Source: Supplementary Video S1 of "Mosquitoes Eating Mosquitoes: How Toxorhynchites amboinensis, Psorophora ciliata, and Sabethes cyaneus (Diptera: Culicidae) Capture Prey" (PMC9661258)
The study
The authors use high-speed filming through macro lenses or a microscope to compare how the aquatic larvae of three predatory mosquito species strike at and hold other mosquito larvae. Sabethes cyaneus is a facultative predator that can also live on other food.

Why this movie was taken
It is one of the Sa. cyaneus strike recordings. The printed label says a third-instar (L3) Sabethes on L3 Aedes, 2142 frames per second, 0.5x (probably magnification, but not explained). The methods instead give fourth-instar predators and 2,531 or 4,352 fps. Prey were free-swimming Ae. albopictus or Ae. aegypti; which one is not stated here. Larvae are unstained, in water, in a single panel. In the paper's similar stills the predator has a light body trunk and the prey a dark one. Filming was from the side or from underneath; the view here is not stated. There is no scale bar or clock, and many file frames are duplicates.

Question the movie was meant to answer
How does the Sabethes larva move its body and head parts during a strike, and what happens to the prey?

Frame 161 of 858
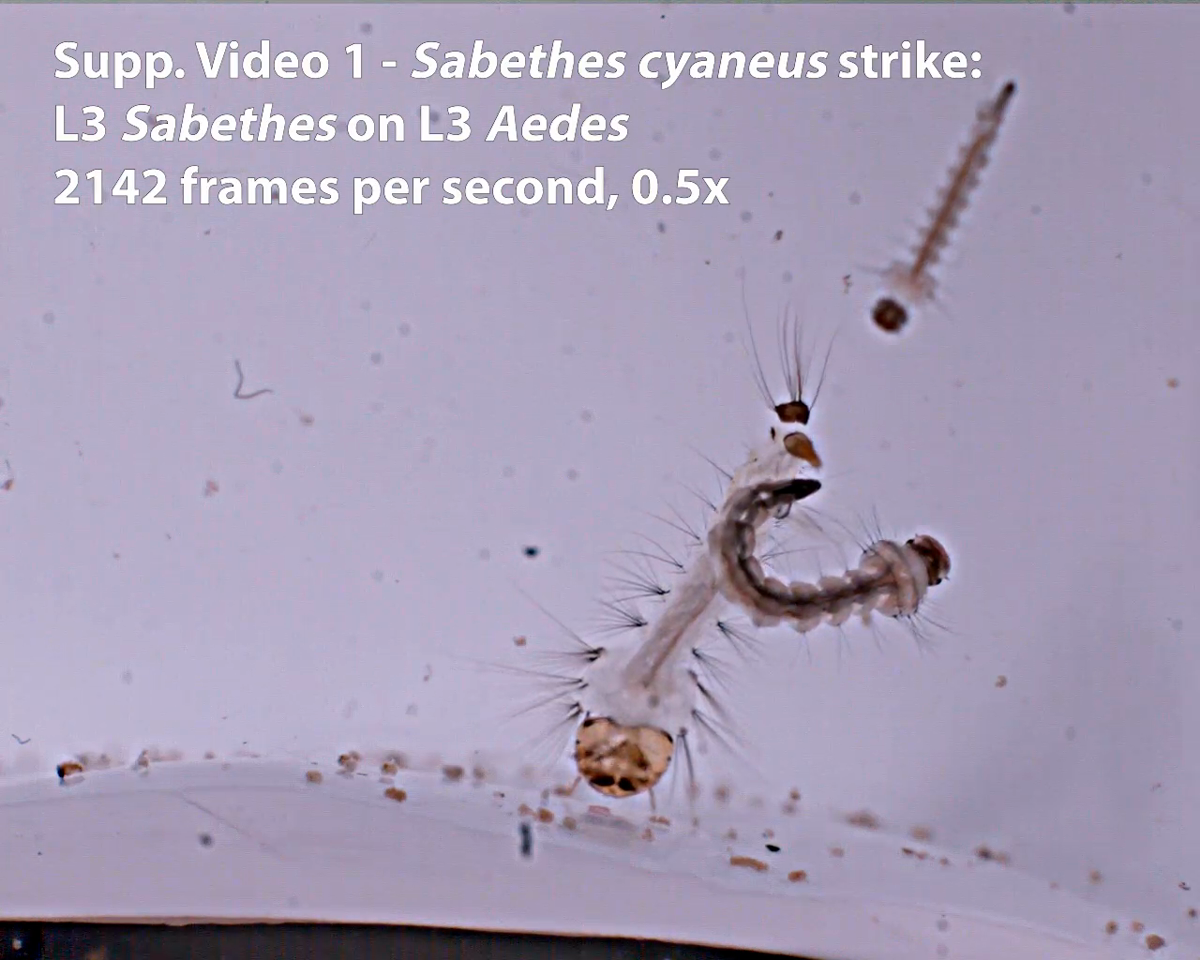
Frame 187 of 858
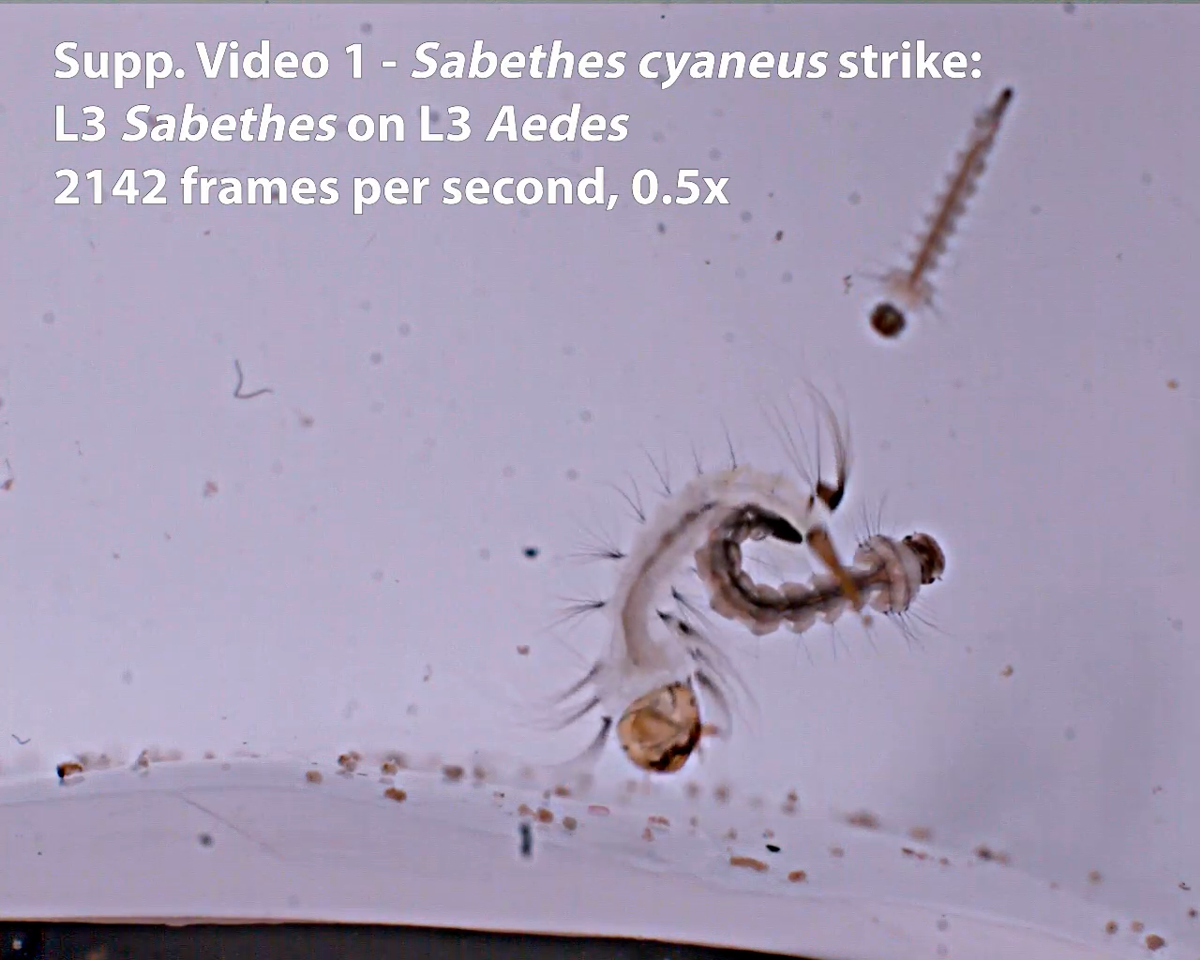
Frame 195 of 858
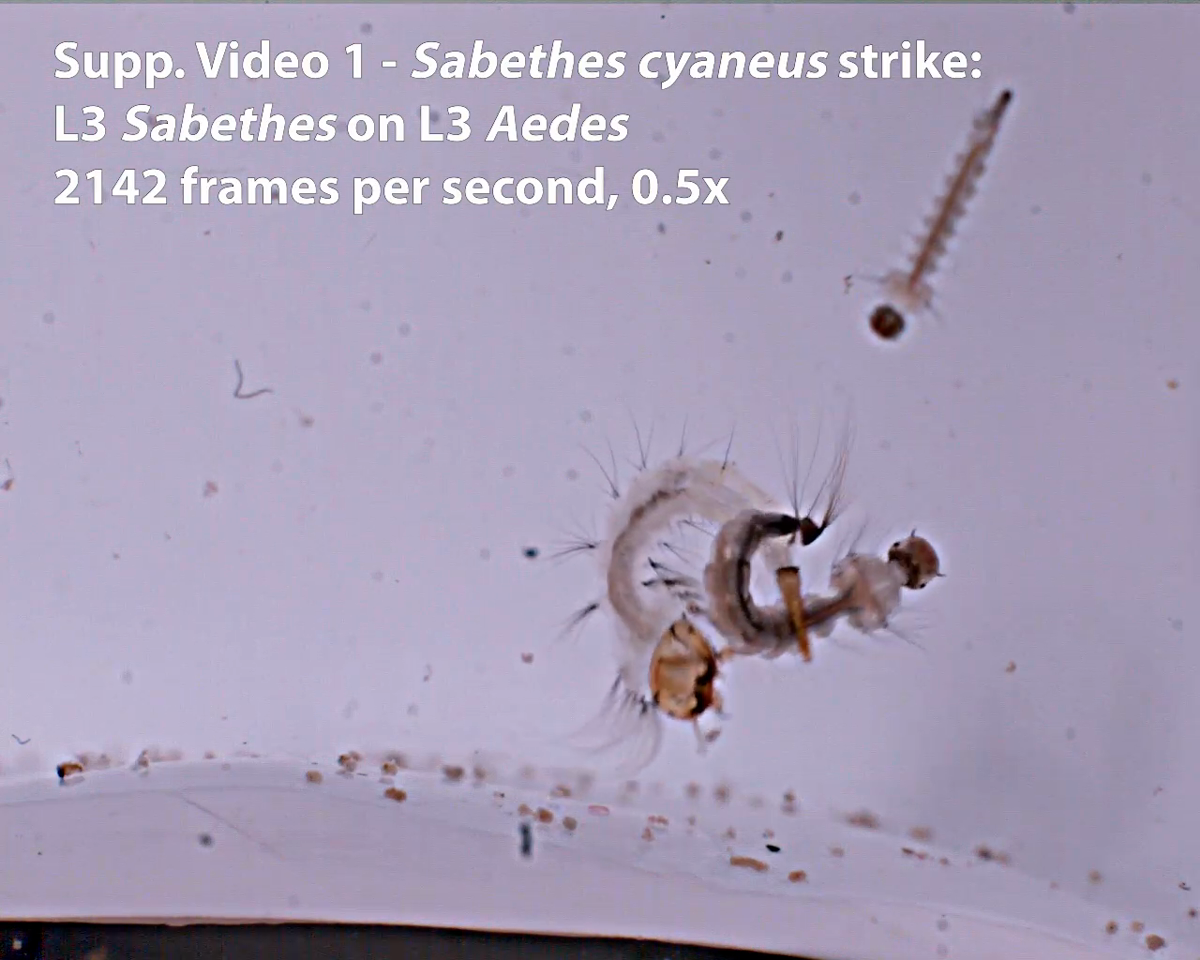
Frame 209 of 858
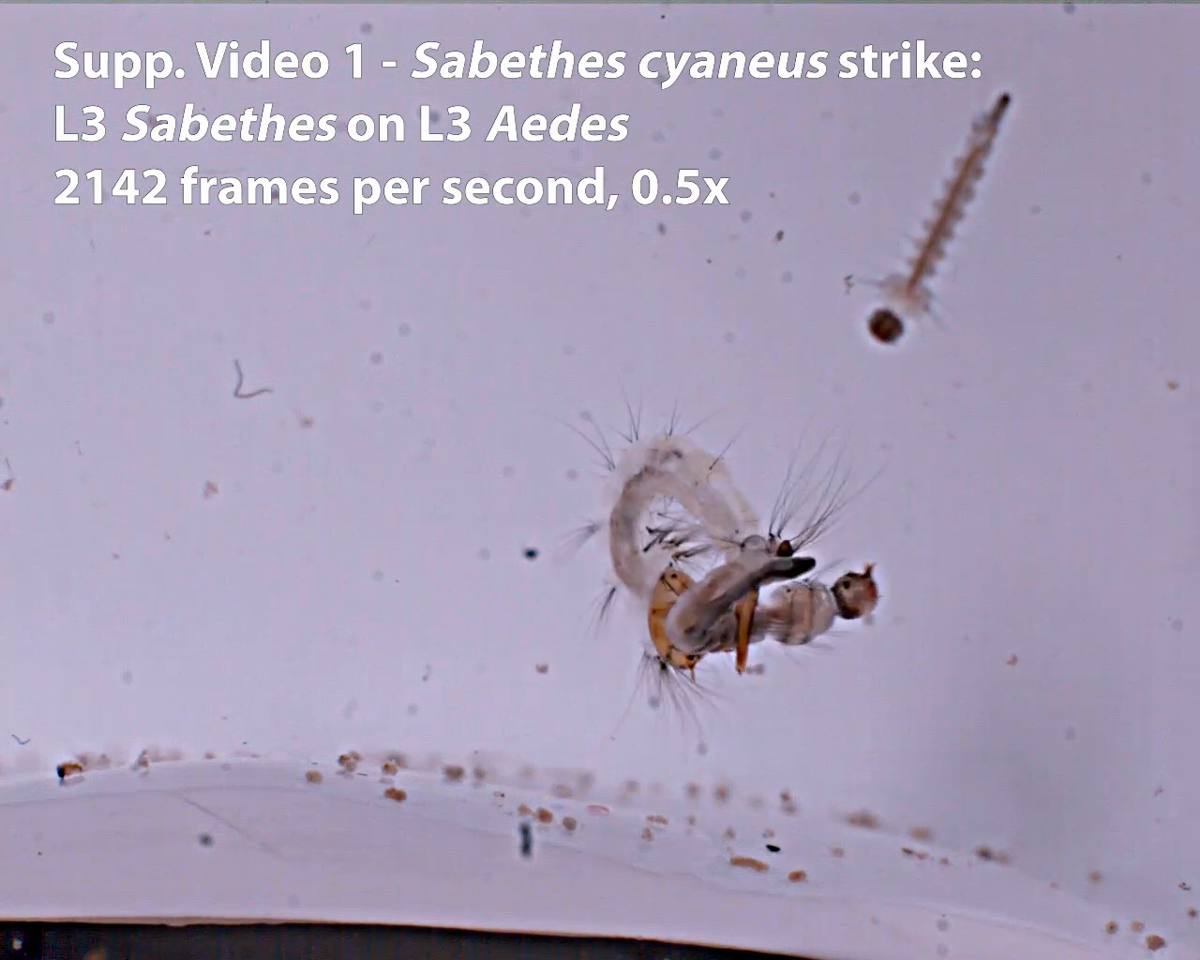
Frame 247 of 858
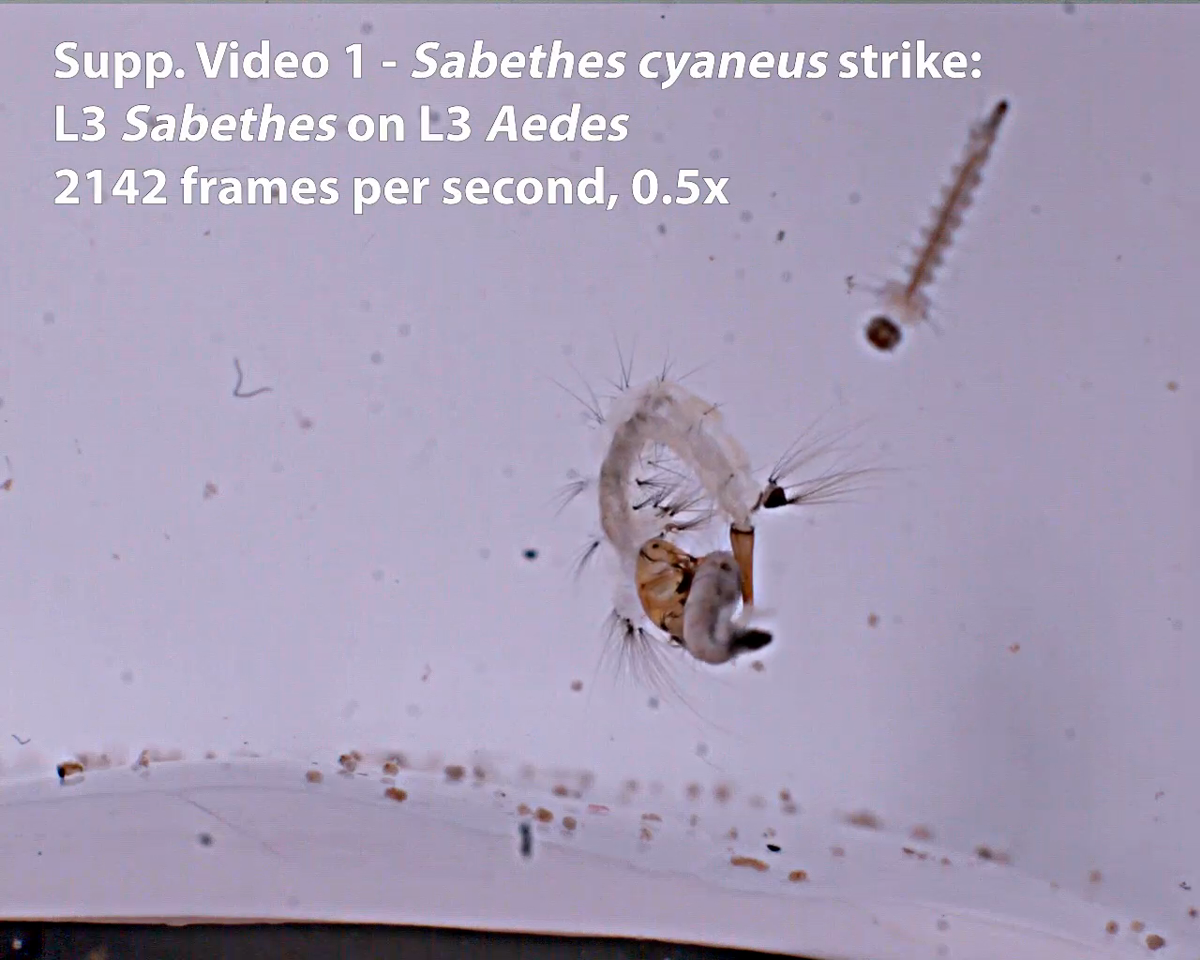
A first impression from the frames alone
The strike may combine a sideways bend with an axial twist that rolls the siphon onto the inside of the curl. Seen: before the strike the siphon looks short. By 187-195 it is long, in the plane of view and on the concave, prey-facing side, with the anal segment and its setae on the outside. The trunk meanwhile bends toward the prey. Established: a mosquito larva's siphon arises dorsally near the tail and the anal segment lies ventral to it. Inference: a pure sideways bend would leave the siphon pointing toward or away from the viewer, and a pure ventral curl would put it outside the loop. The tail must therefore roll relative to the head, the trunk must bend dorsally, or the siphon base must pivot widely. A rear-body twist that starts just before the bend would turn a breathing tube into a sweeping arm and explain why the siphon moves first. The notes call it only a swing through depth.

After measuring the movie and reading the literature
Striking mosquito larva turns its tail toward prey
When a Sabethes larva strikes, it bends sideways and ends with its breathing tube on the inside of the curl and its bristly last segment outside; the source paper already credits this to rotation of the rear segments, and these films do not show how much is true twisting and how much is the tube swinging at its base.

The test that matters most did not support a large twist. If the rear abdomen rolled by about a quarter turn, the dark spots on its two sides should close up in projection. In Video 4, the only one of five Sabethes strikes that starts symmetric, they stay about 36-38 px apart from frame 187 to 197 while the siphon swings through about 64 degrees. The left spot is hard to identify after 189, and the right one fades later, so modest or late roll remains possible. Setae also stay on both margins of the abdomen. No segment-by-segment torsion could be measured in any of the five movies.

The observation itself is real. In the main movie the siphon looks short and already tipped toward the prey, then lengthens in view from 38 px to over 90 px and ends inside the curl, with the saddle and its long setae outside. The frame-difference trace is smooth, so this is not a splice. The same end arrangement appears in Videos 2 and 4 and late in Video 5, so in four of five movies; Video 3 could not be scored. In Video 4 the saddle starts hidden behind the siphon base and moves to the outer side. In Video 2 it is off to one side before the strike, so part of the arrangement can exist at rest.

The best account is a sideways trunk bend with several contributions at the tail: the siphon swings at its base, the saddle swings outward, and the last segments may roll somewhat. What is seen is the arrangement and the siphon swing. The cause and the amount of twist are untested. The idea that the siphon moves first holds in the main movie by the fitted axes, but in Video 4 the head turns earlier.

The paper already reports the essentials. It describes a slight siphon movement to an axial position, a ventrolateral arch, and rotation of the head and posterior segments that keeps the saddle out of the way. Figs. 2 and 3 show and draw the sequence. The nearest other paper opened concerns twisting and bending in swimming sea snakes, a different task. The Psorophora movie opened as a control leaves the tail out of frame.

What remains is detail: how much of the re-aiming is roll, how much is pivot, and where any twist sits. Two-camera tracking of paired setae would decide it.

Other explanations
1. The first reader's version: a large axial twist (near a quarter turn) of the rear abdomen is the main mover. About 25%. For: siphon ends inside and saddle outside in 4 of 5 movies; the paper's wording. Against: S4 spot separation to 197 and setae on both margins.
2. Siphon and saddle pivot at their bases with no roll. About 15%. For: siphon straightens from tilted to axial in S1 and S5, and swings in S4 before the trunk bends. Against: the paper's stated rotation and the late fading of the right spot.
3. Whole body rolls as one piece, then bends dorsally. About 5%. Against: the S4 head keeps both cheeks in view while turning in plane.
A pre-strike offset is not a full rival but contributes: in S2 the saddle is already to one side at rest, and in S1 only one lateral spot shows at rest.

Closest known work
PMC9661258 (source paper, opened): same behaviour; it states rotation of head and posterior segments, its purpose, and the early siphon movement. Left over: how much is twist or pivot, and where. PMC7481709 (passages opened): sea-snake swimming with torsional waves that can exceed 90 deg and lead the lateral waves; similar pairing of twist and bend, but a different animal and task. Searches for related larval predation and torsion found nothing closer; older taxonomic papers were not covered.

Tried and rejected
My first submission took saddle exposure in S4 as proof of roll, and said a pivot could not do it. The spot test does not support that and it is withdrawn, as is the statement that the siphon generally leads. A counter-roll of head and tail was dropped because both eye spots stay on the visible S1 head face. S5 bends into depth. S4 siphon tracking failed after 203 because of prey overlap, and automated S1 landmark tracking returned nothing before 183. Post-capture S4 crops missed the tail from 301 on, so recovery was not tested. S9 was opened as a control and shows no tail. S3 close-ups could not be scored.

